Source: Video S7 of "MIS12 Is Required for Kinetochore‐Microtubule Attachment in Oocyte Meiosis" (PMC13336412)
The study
The authors delete Mis12 in mouse oocytes with a conditional knockout (Mis12 flox/flox; ZP3-Cre), film the oocytes as they mature in culture, and test what MIS12 does in meiosis, partly by putting back different mRNAs.

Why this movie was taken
It shows a Mis12-deleted oocyte with no added Mis12, the comparison for companion movies of Mis12-deleted oocytes given Mis12 mRNA or Ndc80-Mis12 fusion mRNA. The oocyte was injected with mRNA for EGFP-MAP4 (green, microtubules) and H2B-mCherry (magenta, chromosomes), held in IBMX for at least 3 h, then washed and filmed. Single panel, live confocal imaging; the methods give 15 z-slices, 3 µm apart. Frames are 10 min apart; the printed clock runs from 0 to about 16 h 32 min (the figure legend says 13 h). The scale bar has no number in the frames; the matching figure gives 20 µm.

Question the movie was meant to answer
How do the spindle and chromosomes behave over time during meiotic maturation in an oocyte lacking MIS12?

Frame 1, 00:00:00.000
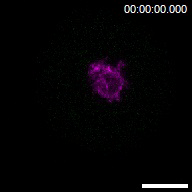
This is a fully grown mouse oocyte at the threshold of meiosis I. It carries paired homologous chromosomes (bivalents), marked by H2B-mCherry, and tubulin that must be built into a spindle without centrosomes, reported by EGFP-MAP4. Normally, once IBMX is washed out, cAMP falls, CDK1 activates and the nuclear envelope breaks down. Microtubules then gather around the chromosomes, sort into a bipolar spindle over several hours, and the bivalents align before the spindle moves to the cortex and a polar body is expelled. MIS12 belongs to the complex that links inner centromere proteins to NDC80, the main microtubule-binding part of the kinetochore. In mouse oocytes, kinetochore-bound NDC80 is also known to help sort microtubules into two poles by recruiting PRC1, so losing MIS12 could affect spindle shape as well as chromosome attachment.

At time zero the oocyte is still in prophase arrest or only just leaving it. Its chromatin is filamentous and largely uncondensed, wrapped around a dim, round space that is probably the nucleolus, with a few strands reaching outward. No separate compact bivalents can be seen. EGFP-MAP4 is only a faint haze through the cytoplasm, so no spindle has begun to assemble. The nuclear envelope is unlabelled, so its state can only be inferred.

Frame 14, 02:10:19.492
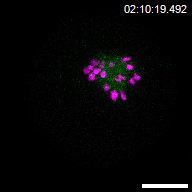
The oocyte has entered meiosis I and is building its first microtubule mass. For the first 40 minutes its chromatin condensed, drawing into a tighter, sharper ring around the nucleolus plus a separate clump. By 50 min the ring was gone and the chromosomes had gathered into thick, compact bodies, with an EGFP-MAP4 patch appearing beside them and brightening over the next half hour. The nuclear envelope therefore probably broke down between 40 and 50 minutes, as rising CDK1 activity would predict, so the oocyte was still in prophase at time zero.

Microtubules then grew in among the chromosomes, and the bivalents moved apart and outward. Most now sit as separate bodies around a diffuse microtubule mass with no distinct poles, probably pushed there by growing microtubules and chromosome-arm motors. Normal oocytes also pass through such an apolar ball with chromosomes on its surface, so this early step evidently proceeds without MIS12, and no defect can be called yet.

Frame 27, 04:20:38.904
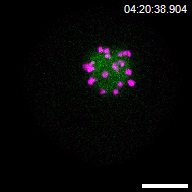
The oocyte keeps building microtubules but has not sorted them into two poles. The EGFP-MAP4 mass fills in and becomes a rounder, denser ball about 20 µm wide, so nucleation and growth continue without MIS12. Its bivalents finish dispersing early: by about 2 h 50 min the crowded cluster on one side has loosened, and by 3 h 20 min chromosomes ring the ball. Those seeming to lie inside it may sit on its near or far face. For the next hour they only shuffle locally, without forming a belt or plate.

Outward push from microtubules and chromosome arms could maintain this arrangement without firm kinetochore attachment. Roughly 3.5 h after the inferred envelope breakdown, many normal oocytes are starting to elongate a bipolar spindle, so this ball is beginning to look late. Loss of NDC80-dependent sorting would fit, but NDC80 is not imaged, and ordinary variation in timing remains possible.

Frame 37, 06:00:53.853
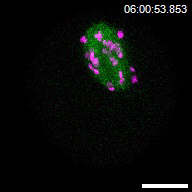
The oocyte now breaks the symmetry of its microtubule ball, but its bivalents do not align with the new axis. The ball stays nearly round until about 5 h 10 min, is ovoid by 5 h 30 min, and over the next 30 minutes stretches into a blunt barrel about 30 µm long and slightly narrower than the ball was, extending mostly toward the nearer cortex. Elongation is therefore possible without MIS12, but it starts roughly 4.5 h after inferred envelope breakdown, later than the 3.4 h average for bipolarization in control mouse oocytes (PMC7253481). One axis held for half an hour does not show a stable bipolar spindle: oocytes lacking NDC80 never made one in meiosis I (0 of 58; PMC7253481). Motors such as kinesin-5, which slide antiparallel microtubules apart, probably drive the stretch without needing kinetochores.

The chromosomes spread along the whole barrel, including near both ends, with several at or beyond its edge and no equatorial belt. Some look drawn out along the spindle axis, so weak attachments or drag on the arms may pull on them. Scatter this wide suggests that stable kinetochore–microtubule attachments are poor, though kinetochores are unlabelled and late congression remains possible.

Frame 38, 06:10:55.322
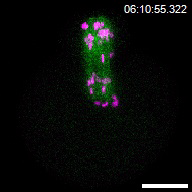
The oocyte abruptly lengthens its spindle, pushes its outer part out of the cell body, and separates the chromosomes into two unequal, ragged groups without first forming a plate. In 10 minutes the microtubule barrel goes from about 30 to 38 µm long and narrows to about 12 µm. The dim cytoplasmic haze, round in the previous frame, now has a bulge about 30 µm wide with shoulders on both sides, and the spindle's outer end reaches some 12 µm beyond the oocyte's round outline. Most chromosomes lie near the two ends, some beyond the inner one, and one or two are left between. This weakens the earlier suggestion of late congression.

Sudden lengthening with protrusion is strong evidence of anaphase I: in normal mouse oocytes, falling CDK1 activity triggers anaphase and drives the spindle outward, so that the cortex protrudes around it (PMC6168559). MIS12 also helps recruit KNL1, a checkpoint scaffold, so weakened checkpoint signalling could permit premature anaphase, only about 5.4 h after inferred envelope breakdown; oocytes lacking NDC80 also divide aberrantly with a checkpoint defect (PMC7253481). Microtubule sliding may still have carried poorly attached bivalents outward, and the frame cannot show whether homologues have separated.

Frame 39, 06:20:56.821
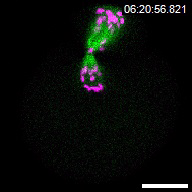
The oocyte is now in anaphase and dividing: a cleavage furrow has probably closed around the spindle. In 10 minutes the spindle's middle goes from about 12 µm wide to a waist of about 4 µm, with a bend and a sharp notch on one side. The whole spindle also shifts about 5 µm outward without lengthening further, carrying its outer half deeper into the polar body that had begun to bulge. Continued outward travel after anaphase onset is the normal way mouse oocytes seat the spindle in a protruding polar body (PMC6168559), so this drive apparently works without MIS12, although the membrane itself is unlabelled.

EGFP-MAP4 brightens on both sides of the waist, consistent with microtubules being bundled into a central spindle as CDK1 activity falls. The chromosomes still form two ragged groups. One sits in the waist and two lag just on its polar-body side, so some may be trapped or missorted. Division about 5.5 h after inferred envelope breakdown, with no plate seen, suggests that the checkpoint failed to hold unaligned chromosomes. Whether homologues separated or whole bivalents were partitioned remains unresolved.

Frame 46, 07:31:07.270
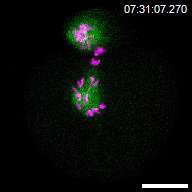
The oocyte has finished the first division and is apparently moving straight into meiosis II, still without aligning its chromosomes. Over the first 40 minutes its retained chromosomes draw into a compact, curved mass at the inner end of the half-spindle, while microtubules taper to the waist. From about 7 h 10 min that mass loosens, and by 7 h 30 min separate chromosomes are scattered around a broader microtubule body about 19 µm long, reaching some 10 µm deeper into the oocyte, with no plate. Rising CDK1 activity probably drives this new assembly, and the scatter repeats the meiosis I defect.

The polar body rounds up and holds many clumped chromosomes in diffuse microtubules. Two clumps remain near the neck, where EGFP-MAP4 has almost gone, so the central spindle has probably disassembled, leaving missorted chromosomes behind. Their final side is unclear without a membrane marker. The chromosomes stay condensed, as expected between the meiotic divisions, but dyads cannot be told from bivalents.

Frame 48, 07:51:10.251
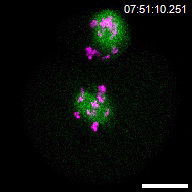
The oocyte's retained chromosomes and microtubules now separate fully from the polar body and return to a rounded, apolar array. The EGFP-MAP4 body loses its tapered link to the neck, becomes about as wide as it is long (roughly 17 µm), and moves about 5 µm deeper. Chromosomes still stud it inside, around and beyond its edge, so a second assembly attempt is again producing neither clear poles nor a plate. A normal meiosis II spindle stays near the cortex; this drift suggests that anchoring there is weak.

The stragglers resolve at least partly. By 7 h 41 min the inner clump has moved some 4 µm into the oocyte, while the outer one stays by the polar body. By 7 h 51 min the inner clump is no longer separate; it has probably joined the oocyte's array, though 10-minute gaps prevent certain tracking.

The polar body's microtubules and chromosomes also shift sideways by about 10 µm, leaving clumps outside the microtubule mass. Its contents remain condensed and mobile.

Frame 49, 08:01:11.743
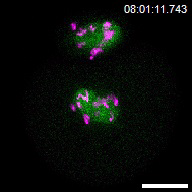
The oocyte's second microtubule array begins to lose its round shape, but its chromosomes still form no plate. The EGFP-MAP4 body widens from about 17 to 20 µm, roughly parallel to the near cortex, and becomes two broad lobes with a shallow notch. This could be early sorting toward two poles or only a transient, poorly focused shape. Chromosomes occupy both lobes and the edges, so the alignment failure persists, consistent with weak kinetochore attachment. The array has not moved noticeably deeper, so its earlier drift may have been a brief adjustment.

The polar body also rearranges its contents: its microtubule mass flattens from nearly round to about 22 by 14 µm and dims. Several condensed chromosomes now lie apart from one large clump, and the neck-side clumps are closer to the microtubules. Its microtubules probably push or carry these chromosomes, although rotation of the polar body could contribute. Neither chromosome set decondenses, which argues against a return to interphase.

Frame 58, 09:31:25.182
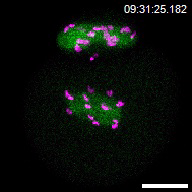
Both products of the division now elongate their microtubule arrays, but neither aligns its chromosomes. By 8 h 21 min the oocyte's two-lobed body has become an oblique barrel, which lengthens slowly from about 23 to 26 µm and keeps broad, unfocused ends. The earlier shape was therefore probably the start of elongation rather than a passing distortion. Gaining an axis here without MIS12 fits work on oocytes lacking NDC80, which often make stable bipolar spindles in meiosis II despite badly misaligned chromosomes (PMC7253481). Chromosomes spread along the length and increasingly to the edges, several beyond them. Outward push without firm kinetochore attachment would explain this. No second anaphase occurs, perhaps because CSF arrest, which normally holds eggs in metaphase II, is starting.

The polar body's array stretches from about 20 to 35 µm within 20 minutes, shortens to about 29 µm by 9 h 11 min and re-extends to 35 µm, while turning parallel to the oocyte surface and bending, probably confined by the zona. Its condensed chromosomes remain scattered. Most of the neck-side chromatin joins it, but a small two-part body stays between the arrays, apparently unattached to either.

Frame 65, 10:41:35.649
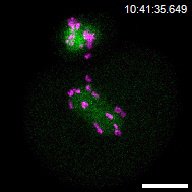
The oocyte's second spindle barely lengthens further, but its chromosomes drift toward the two ends instead of an equator. The array goes from about 26–28 to 28–30 µm with no clear narrowing, and tilts so that one end points more toward the polar body. By 10 h 41 min its middle is nearly clear: the central third holds only about a tenth of the chromosome signal, down from about a third. Without firm attachment, microtubule sliding and arm-directed pushing could carry them outward. The change is gradual, with no furrow or sudden lengthening like that in meiosis I, so it does not yet show a second anaphase. From 10 h 21 min, one chromosome sits beyond the end nearest the polar body, then lies several micrometres clear, apparently poorly held.

The polar body's array bends into a U by 10 h 01 min, then shrinks within 40 minutes to a compact mass about 17 µm across, with crowded, still-condensed chromosomes. The spindle may have collapsed, or folded and turned end-on; overlap in projection could explain its brighter EGFP-MAP4. The small body between the arrays remains stranded.

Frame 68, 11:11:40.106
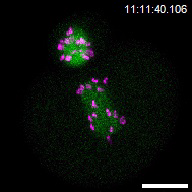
The oocyte holds its second spindle in an arrested state, turning it without aligning or separating chromosomes. The array stays roughly 25–28 µm long but swings more nearly perpendicular to the cortex beneath the polar body. Its middle does not keep clearing: by 11 h 11 min chromosomes are spread through the inner half, with a smaller cluster around the outer end. The earlier poleward drift was therefore not a second anaphase; CSF arrest fits, with weak attachments letting chromosomes wander. Two now lie just beyond the outer end. Several small V-shaped or two-part bodies could be dyads, and one small closed ring, about 3 µm across, sits beside the inner half, but this resolution cannot settle chromosome type.

The small body between the arrays is no longer stranded: by 10 h 51 min it has probably joined the polar body's chromatin. There, the compact array reopens into a bent form, then rounds up again by 11 h 11 min. This favours folding or turning over permanent collapse. Its chromosomes stay condensed and end mostly around the microtubule mass, so the polar body also remains in an M-phase-like state.

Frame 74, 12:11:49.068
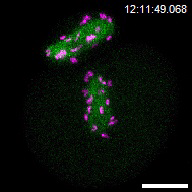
The oocyte remains arrested in meiosis II with its chromosomes still unaligned, while the polar body re-extends its array. The oocyte's EGFP-MAP4 spindle stays about 27 µm long, slims slightly and points almost straight inward from the cortex. Its chromosomes split into outer and inner groups by about 11 h 40 min, but the gap has refilled by 12 h 11 min, leaving them strung along both flanks and around the ends. With no furrow or sudden elongation, this again looks like wandering rather than anaphase, as expected if CSF arrest holds while attachments stay weak.

In the polar body, the compact mass begins opening at 11 h 31 min, bends, then straightens by 12 h 11 min into a barrel about 33 µm long and 10 µm wide, near its earlier maximum. Its EGFP-MAP4 becomes more even as it extends. Recovery to that length strengthens folding or end-on turning over disassembly, although regrowth could contribute. Chromosomes, still condensed, spread throughout and beyond its edges.

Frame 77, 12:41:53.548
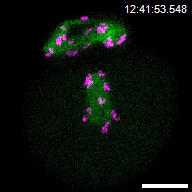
In the polar body, the microtubule array opens from a single barrel into separate bundles. It first thins in its middle, and by 12 h 31 min EGFP-MAP4 is concentrated in two broad lobes joined by a dim bridge. Ten minutes later, one bundle arcs along the outer side and another runs on the oocyte side, enclosing a microtubule-poor gap about 8 by 4 µm. The array now spans about 37 µm, nearly the full width of the cell's faint outline (about 40 µm), so continued sliding or growth in that space may make its bundles buckle and splay. Weak crosslinking between bundles could contribute, but a link to NDC80–PRC1 recruitment is doubtful here, since that requirement was found in meiosis I and not in meiosis II (PMC7253481). Its still-condensed chromosomes scatter along both arms, with larger clumps near the brighter end.

The oocyte's spindle shortens only slightly, by 1–2 µm. Its chromosomes again collect toward both ends, leaving one body near the middle. With neither elongation nor a furrow, this is probably another round of wandering during arrest rather than a second anaphase.

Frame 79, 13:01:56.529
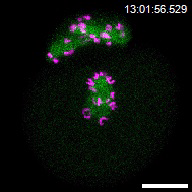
The polar body re-merges its splayed microtubules, while the oocyte continues its unaligned arrest with a shortening spindle. In the polar body, the outer bundle has dimmed and broken up by 12 h 51 min. By 13 h 01 min the gap has closed, and one arched band follows the oocyte surface, still about 37 µm across its ends. The splaying noted earlier was therefore transient, so crosslinking or motors can still gather the bundles, although rotation may have hidden part of the gap. Its condensed chromosomes redistribute along the band without aligning.

The oocyte's spindle holds its length at first, then shortens to about 20 µm, perhaps partly by tilting. Chromosomes crown its outer end and line both flanks, again without a furrow. One persistent open ring, about 4–5 µm across, and a hook-shaped body sit at the inner end. The ring could be an unseparated bivalent, but a dyad with curved arms or two adjacent dyads could look similar.

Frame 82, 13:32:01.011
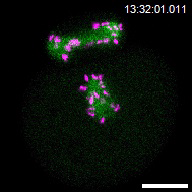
The polar body straightens its arched microtubule array while the oocyte, still arrested, reshapes its spindle without aligning chromosomes. In the polar body, the arch flattens steadily and becomes a slimmer, nearly straight barrel about 32–33 µm long, shorter end to end than before. Its chromosomes thin out in the middle, mainly on the outer side, and crowd toward both ends, though several still line the oocyte-facing edge. Relaxed bending with outward transport could explain this; it is not a clean anaphase separation.

The oocyte's spindle stays about 20 µm long, so its shortening has paused, but its outer end narrows to about 6 µm, giving a wedge shape. This may be partial pole focusing, yet chromosomes still cap that end, and two sit just off its side, apparently loosely held. The hook-shaped body becomes a compact rod by 13 h 21 min, probably by turning, so outline alone is poor evidence of chromosome type. The ring moves against the spindle flank and looks smaller, without visibly splitting.

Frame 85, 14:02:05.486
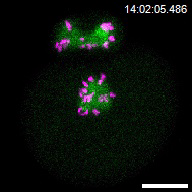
The oocyte loses the elongated form of its second spindle while remaining unaligned. The wedge persists at 13 h 42 min, then shortens and broadens, until by 14 h 02 min the EGFP-MAP4 body is nearly round, about 17 µm long and 15 µm wide. Its narrow outer end has spread out, so the partial pole focusing was not stable. Chromosomes ring the mass, much as in the first apolar balls. Loss of kinetochore-dependent sorting alone may not explain this, because most oocytes lacking NDC80 keep a stable bipolar spindle in meiosis II (38 of 56; PMC7253481); some of the shortening could also be end-on tilt. No furrow accompanies it, so arrest apparently holds. The open chromosome ring reappears at the inner edge, about 4–5 µm across, so its earlier smaller outline was probably due to turning; its type remains unresolved.

The polar body's barrel bends into a saddle, its ends curling away from the oocyte, and shortens from about 33 to 26 µm. EGFP-MAP4 concentrates toward one end. Chromosomes first form a row along the oocyte-facing edge, then mostly cluster at both ends, probably carried by the bending microtubules; a few remain in the bridge.

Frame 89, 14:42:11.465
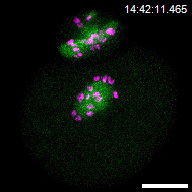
The oocyte regains an elongated second spindle, still without a plate or furrow. Its EGFP-MAP4 body goes from nearly round to an oblique barrel about 19 µm long and 13 µm wide, so the recent loss of axis was reversible, or partly end-on tilt. Three chromosomes now cap the outer end and others scatter along the flanks and interior, consistent with weak attachment. The open ring rides outward with the inner end, then appears as two bodies about 3 µm apart. It may have come apart, or simply turned; one frame cannot distinguish a dividing bivalent from two neighbouring dyads.

The polar body gathers its saddle into a compact mass by 14 h 22 min, then within 20 minutes re-extends along a new oblique axis to about 28 µm. A smaller microtubule branch points outward, suggesting a third pole or splayed bundle. Its chromosomes, still condensed, mostly string along the main axis, while a pair lies apart from the microtubules. Repeated folding and extension suggests persistent sliding forces inside a confined cell, although rotation contributes uncertainty.

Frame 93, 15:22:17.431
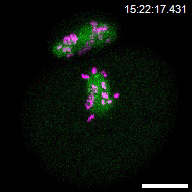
The oocyte stays unaligned and apparently arrested while its second spindle swings and again becomes wedge-shaped. The array first rounds slightly, then re-extends by 15 h 22 min to about 19 µm long and 10 µm wide, its narrower end facing the polar body. Partial pole focusing therefore recurs without becoming stable, although tilt contributes. Three chromosomes lie beyond that end, one sits clear of a flank and another lies beyond the inner end, as weak attachment would allow. No furrow appears. A loop is visible again at the inner edge by 14 h 52 min, and a ring sits on the nearby flank at the end. This weakens the suggestion that the ring came apart; turning fits better, and its type remains unresolved.

The polar body reabsorbs its extra microtubule branch into one barrel about 29 µm long, so the third pole was transient. The detached chromosome pair dims, then probably rejoins the array. Its chromosomes, still condensed, gather mostly toward both ends, but several linger along the oocyte-facing edge, unlike a clean anaphase.

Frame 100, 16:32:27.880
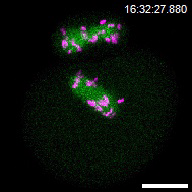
The oocyte re-extends its second spindle yet reaches the end of filming without a plate. The array first rounds up until about 16 h 02 min, then lengthens steadily over 30 minutes into an oblique barrel about 26 µm long and 10–11 µm wide, close to its earlier maximum, so bipolarity remains recoverable without MIS12. Its chromosomes separate into a small outer group and a larger inner one, while one stays detached beside the flank. The gradual pace, unequal groups and absent furrow resemble the earlier reversible drift more than anaphase II, though the final frame cannot exclude its onset.

The polar body's barrel stretches to about 35 µm, thins in its middle, then bends and shortens to about 27 µm, with still-condensed chromosomes scattered throughout.

Overall, MIS12 loss here leaves microtubule assembly and elongation possible, but not stable spindle shape or alignment, consistent with failed kinetochore attachment. Division still occurred, suggesting weak checkpoint control; chromosome type remains unresolved.

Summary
Mouse oocytes build meiotic spindles without centrosomes, by nucleating microtubules around chromosomes and sorting them into two poles. Kinetochores, which include MIS12, then attach and align the chromosomes. This Mis12-deleted oocyte condensed its chromatin from prophase and probably broke down its nuclear envelope at 40–50 min. An apolar microtubule ball formed by about 2 h 10 min, with bivalents around its surface. It stayed nearly round until about 5 h 10 min, became a barrel by 6 h, and entered anaphase at 6 h 10 min without a plate, its outer end already inside a cortical bulge. By 6 h 20 min the spindle was pinched, leaving two ragged chromosome groups and stragglers at the waist, and a polar body formed. Its chromosomes stayed condensed as a second array assembled from about 7 h 30 min. Until 16 h 32 min that array elongated, turned, rounded up and re-extended, with no plate or second furrow, consistent with CSF arrest. The polar body's array also kept folding and extending.

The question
Without MIS12, this oocyte assembled and elongated microtubule arrays, but its chromosomes never aligned. They ringed the ball, scattered along the barrel at 6 h, divided raggedly at 6 h 10–20 min, and remained dispersed to the end (10 h 41 min, 13 h 01 min, 16 h 32 min). The second spindle had no stable shape, nearly rounding at 14 h 02 min. Companion movies support a link to MIS12: a control (Movie 1) has a plate by 5 h 51 min, and a Mis12-deleted oocyte given Mis12 mRNA (Movie 8) gathers most chromosomes before dividing and shows a meiosis II plate by 12 h 21 min, whereas two other Mis12-deleted oocytes (Movies 2 and 3) also scatter theirs. The pattern resembles oocytes lacking NDC80, except that most of those regain a stable bipolar spindle in meiosis II (PMC7253481). The movie answers the question clearly for visible behaviour, but only partly for cause: kinetochores, attachments, checkpoint activity and membrane are unlabelled, chromosome type is unresolved, and single oocytes cannot give frequencies.

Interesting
First, the oocyte divided within about an hour of losing its round spindle shape, with chromosomes unaligned, about 5.4 h after inferred envelope breakdown; the control took about 9.5 h and the Mis12-rescued oocyte about 7 h. The checkpoint may be weak, and falling CDK1 activity may itself have driven the late elongation. The sequence is clear; the cause is uncertain. Imaging securin or cyclin B1 destruction and MAD2, with and without a proteasome inhibitor, would test both.

Second, the polar body kept condensed chromosomes and reshaped a bright array for about 10 h, reaching 37 µm. The Mis12-rescued oocyte's polar body also keeps condensed chromosomes and an array that lengthens and bends, so this is probably not an effect of losing MIS12. It may retain CDK1 activity while confinement buckles its spindle, but rotation confounds the folding. A CDK1 sensor, membrane marker and zona removal would help.

Third, ring-shaped chromosomes appeared in the oocyte after division (a small one at 11 h 11 min, a larger open one at 13 h 01 min). Either could be an unseparated bivalent, implying incomplete cohesin cleavage or partitioning of whole bivalents. Confidence is low, since a dyad or neighbouring dyads could look similar. Kinetochore labelling, chromosome spreads, REC8 staining and a separase sensor would distinguish these.

